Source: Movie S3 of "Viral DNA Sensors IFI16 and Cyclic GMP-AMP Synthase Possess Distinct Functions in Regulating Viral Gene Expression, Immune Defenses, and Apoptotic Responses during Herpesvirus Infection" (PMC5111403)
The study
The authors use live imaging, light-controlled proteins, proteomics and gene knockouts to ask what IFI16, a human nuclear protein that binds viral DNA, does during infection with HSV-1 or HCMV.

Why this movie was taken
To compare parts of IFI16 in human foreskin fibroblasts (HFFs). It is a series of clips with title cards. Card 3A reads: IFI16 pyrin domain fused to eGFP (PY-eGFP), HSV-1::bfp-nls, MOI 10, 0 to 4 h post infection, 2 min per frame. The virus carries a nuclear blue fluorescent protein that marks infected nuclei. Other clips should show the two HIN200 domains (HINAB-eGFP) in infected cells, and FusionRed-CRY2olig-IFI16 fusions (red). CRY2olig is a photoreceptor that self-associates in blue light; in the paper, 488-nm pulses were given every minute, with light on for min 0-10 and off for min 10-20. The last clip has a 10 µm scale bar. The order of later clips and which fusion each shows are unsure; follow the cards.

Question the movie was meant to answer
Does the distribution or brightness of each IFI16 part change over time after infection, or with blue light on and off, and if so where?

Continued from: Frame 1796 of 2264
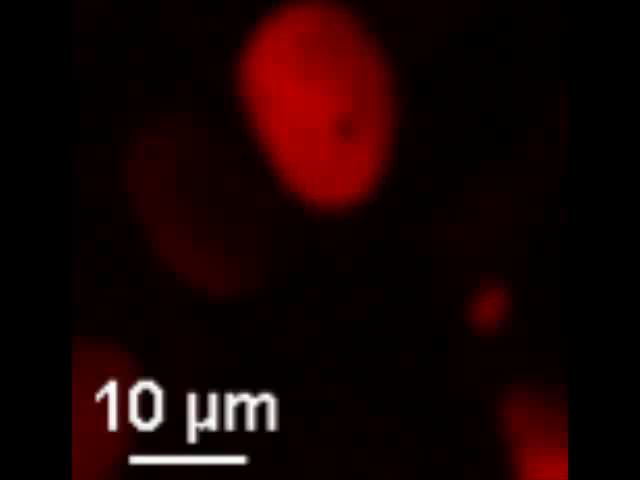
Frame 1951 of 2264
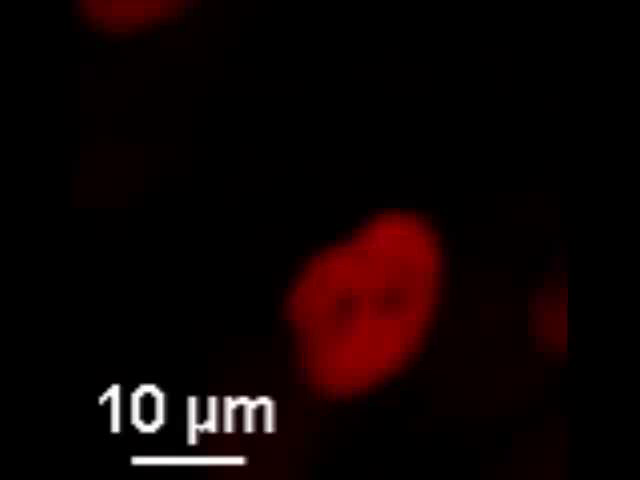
The series now tests IFI16's self-assembly module: can light-driven CRY2olig contacts make the pyrin domain cluster without virus or the HIN200 DNA grip? In this new fibroblast, FusionRed-CRY2olig-IFI16-PY fills a nucleus about 12 by 18 µm almost evenly, with little in the cytoplasm and no puncta at the rim or inside. Crowding by CRY2olig could push pyrin domains past the concentration they need to polymerise, and pyrin contacts might then outlast the light. This is the opening view of the clip, so it is the baseline against which any response must be judged, not a failure to assemble. The shallow dent in the nucleus has no clustered signal and is probably cytoskeletal pressure.

The fusion is depleted from two central patches 2-3 µm across, probably nucleoli, where PY-eGFP had accumulated. Because this fusion lacks HIN200 domains, their chromatin binding is not needed for that exclusion; the bulky FusionRed-CRY2olig tag is a likelier cause, though import sequences may differ.

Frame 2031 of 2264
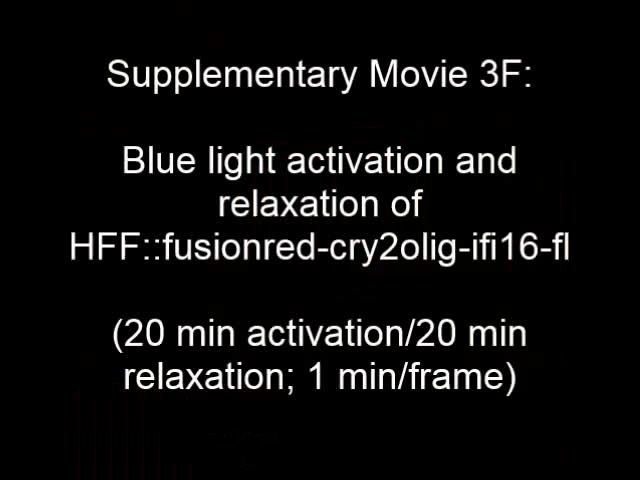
The pyrin domain switches from dispersed to clustered and back. FusionRed-CRY2olig-IFI16-PY first becomes slightly uneven, then gathers from about 8-10 min into about ten puncta, some near the nuclear rim and some inside. They grow in place to roughly 1.5-2 µm, strongest at about 20-22 min, as the nucleoplasm dims by about 15%, so they recruit the soluble pool. They then fade where they sit and are gone by about 31 min, leaving the nucleus nearly uniform with both nucleolus-like patches visible again.

The peak falls at the scheduled light-off, which fits light activation then relaxation, though light is unmarked. The NLS and HINAB fusions built no such puncta, so pyrin contacts probably amplify small CRY2olig clusters without virus or HIN200 domains; expression may differ, and endogenous IFI16 could join. My suggestion that pyrin contacts might long outlast the light is not supported here.

These puncta lie no closer to the nuclear edge than chance would place them, whereas the PY-eGFP puncta in infected cells hugged the rim, so clustering alone does not select the periphery. The nucleoplasm recovers fully as the puncta dissolve, whereas PY-eGFP's pool did not refill during infection, which favours removal there, though bleaching remains possible.

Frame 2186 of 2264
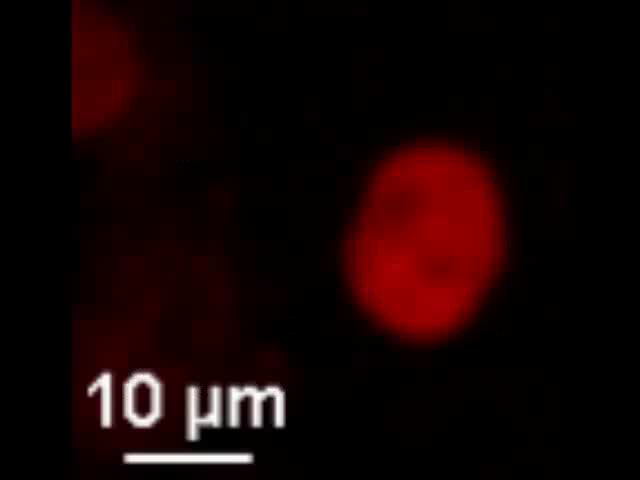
The series now rebuilds the whole sensor: full-length IFI16 joins the pyrin domain, which clustered reversibly under the light protocol, to the HIN200 DNA grip, which formed no clusters when fused to CRY2olig. FusionRed-CRY2olig-IFI16-FL is dispersed through a fibroblast nucleus about 12 by 16 µm, with no puncta at the rim or inside and little signal in the cytoplasm. Having a pyrin domain and host DNA to bind is therefore not enough to produce visible assemblies here. Chromatin binding might hold molecules apart until light-driven contacts, or a long stretch of accessible viral DNA, bring pyrin domains together. The light state is unmarked, but this is at the start of the clip, so the protein has probably yet to respond.

Two patches 2-3 µm across hold less fusion and are probably nucleoli, as in the PY fusion, which fits the bulky tag limiting entry. A neighbouring nucleus is dimmer, probably through lower expression or focus.

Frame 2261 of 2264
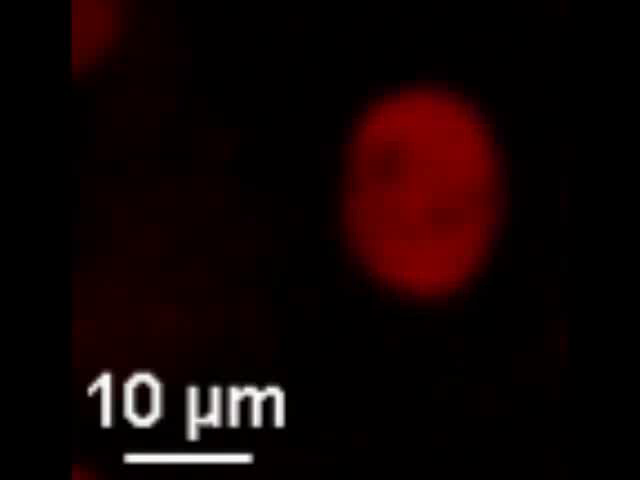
Full-length IFI16 assembles and disperses like its pyrin domain, so the HIN200 DNA grip neither blocks clustering nor locks it in place here. FusionRed-CRY2olig-IFI16-FL first gathers within about 5-7 min at three sites, two on the nuclear rim and one inside. These grow to about 2 µm as roughly six smaller puncta join them and the nucleoplasm dims, which indicates recruitment from the soluble pool. Clustering is strongest near 20 min, the scheduled end of blue light. The small puncta then fade first and the early, large ones last, until at about 30 min the nucleus is nearly even again and both probable nucleoli reappear.

Light-driven CRY2olig contacts probably seed clusters that pyrin contacts enlarge, and these lose material once CRY2olig relaxes, although the light state is unmarked. The pool largely refills as the puncta go, then ends somewhat dimmer than at the start, probably from bleaching or focus change.

Several puncta sit near the rim with no virus listed, but so much of a flat nucleus lies near its edge that their positions do not differ clearly from chance. The PY-eGFP puncta in infected cells were much tighter to the rim, so light clustering does not reproduce that peripheral targeting. Lasting assembly may need a persistent scaffold such as viral DNA, but this clip does not test that.

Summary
IFI16 senses herpesvirus DNA by combining a pyrin domain that self-associates with HIN200 domains that grip DNA. In the 0-4 h infection clip, PY-eGFP had puncta tight against the nuclear rim from the first view (frame 151). They multiplied and grew for about an hour while the soluble and nucleolar pools fell far more than the puncta gained, then all were lost (by frame 371, about 2.3 h). BFP-NLS was faint in the same nucleus at about 2 h, clear at 3 h (frame 416) and strong at 4 h; matching puncta spacing identifies the cell across the jump between views.

In the 0-8 h clip, HINAB-eGFP stayed diffuse and nucleolar through frame 836, then formed small puncta at the rim and inside from about 2.5 h (by frame 1011). BFP appeared at about 5 h and rose to 7 h (by frame 1301) as puncta multiplied and persisted.

Without virus, under a stated 20 min light and 20 min dark, the NLS control and HINAB CRY2olig fusions formed no lasting discrete puncta (frames 1491-1796). The pyrin (1951-2031) and full-length (2186-2261) fusions clustered from about 5-10 min, peaked near 20 min, and had dispersed by about 31 min. Pyrin contacts probably amplify seeds supplied by viral DNA or CRY2olig. Times are estimated from each card's frame interval.

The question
Mostly answered. Distribution does change with time after infection. PY-eGFP gathers into large, mostly peripheral puncta and then disappears (151-371), while HINAB-eGFP forms small puncta at the rim and inside, its nucleolar signal falls, and its pool persists (836-1336). Under the light protocol, only the pyrin and full-length fusions cluster strongly and reversibly, at the rim and inside (1951-2031, 2186-2261); NLS and HINAB show at most slight mottling and, in one neighbouring control nucleus, a soft patch (1491-1796).

Viral DNA is unlabelled, light state is unmarked, few cells are followed, and BFP refreshes only about hourly. There is no uninfected eGFP control in this movie, although the same study's mock clip shows full-length IFI16-eGFP keeping its signal for over 8 h. Refocusing limits brightness claims, so DNA binding and degradation remain inferred.

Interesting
The HINAB-rich nucleolus broke into lobes and dimmed before BFP was detectable (frames 1011-1016), while a neighbour's stayed compact, as did nucleoli with full-length IFI16 in mock-infected cells. Early infection may remodel nucleoli or draw HINAB away. Moderate confidence, because refocusing intervened for part of it. Test: co-image a nucleolar marker and labelled viral genomes in z-stacks, with HINAB cells mock-infected.

Infection-linked PY-eGFP puncta sat about 0.5 µm from the nuclear edge, whereas light-clustered pyrin and full-length puncta lay no closer to it than chance. Self-association alone may therefore not choose the periphery; incoming viral genomes may. Moderate confidence, because the light clips are coarser and single-plane. Test: map both kinds of puncta in 3D against lamin and labelled genomes.

PY-eGFP's pool never refilled as its puncta vanished, whereas the light-induced pools largely recovered and HINAB persisted alongside BFP. This fits reports that HSV-1 ICP0 promotes IFI16 degradation through its pyrin domain (PMC6650555). Moderate confidence, because bleaching and expression differ. Test: compare ICP0-null virus and proteasome inhibition, with bleaching controls and immunoblots.

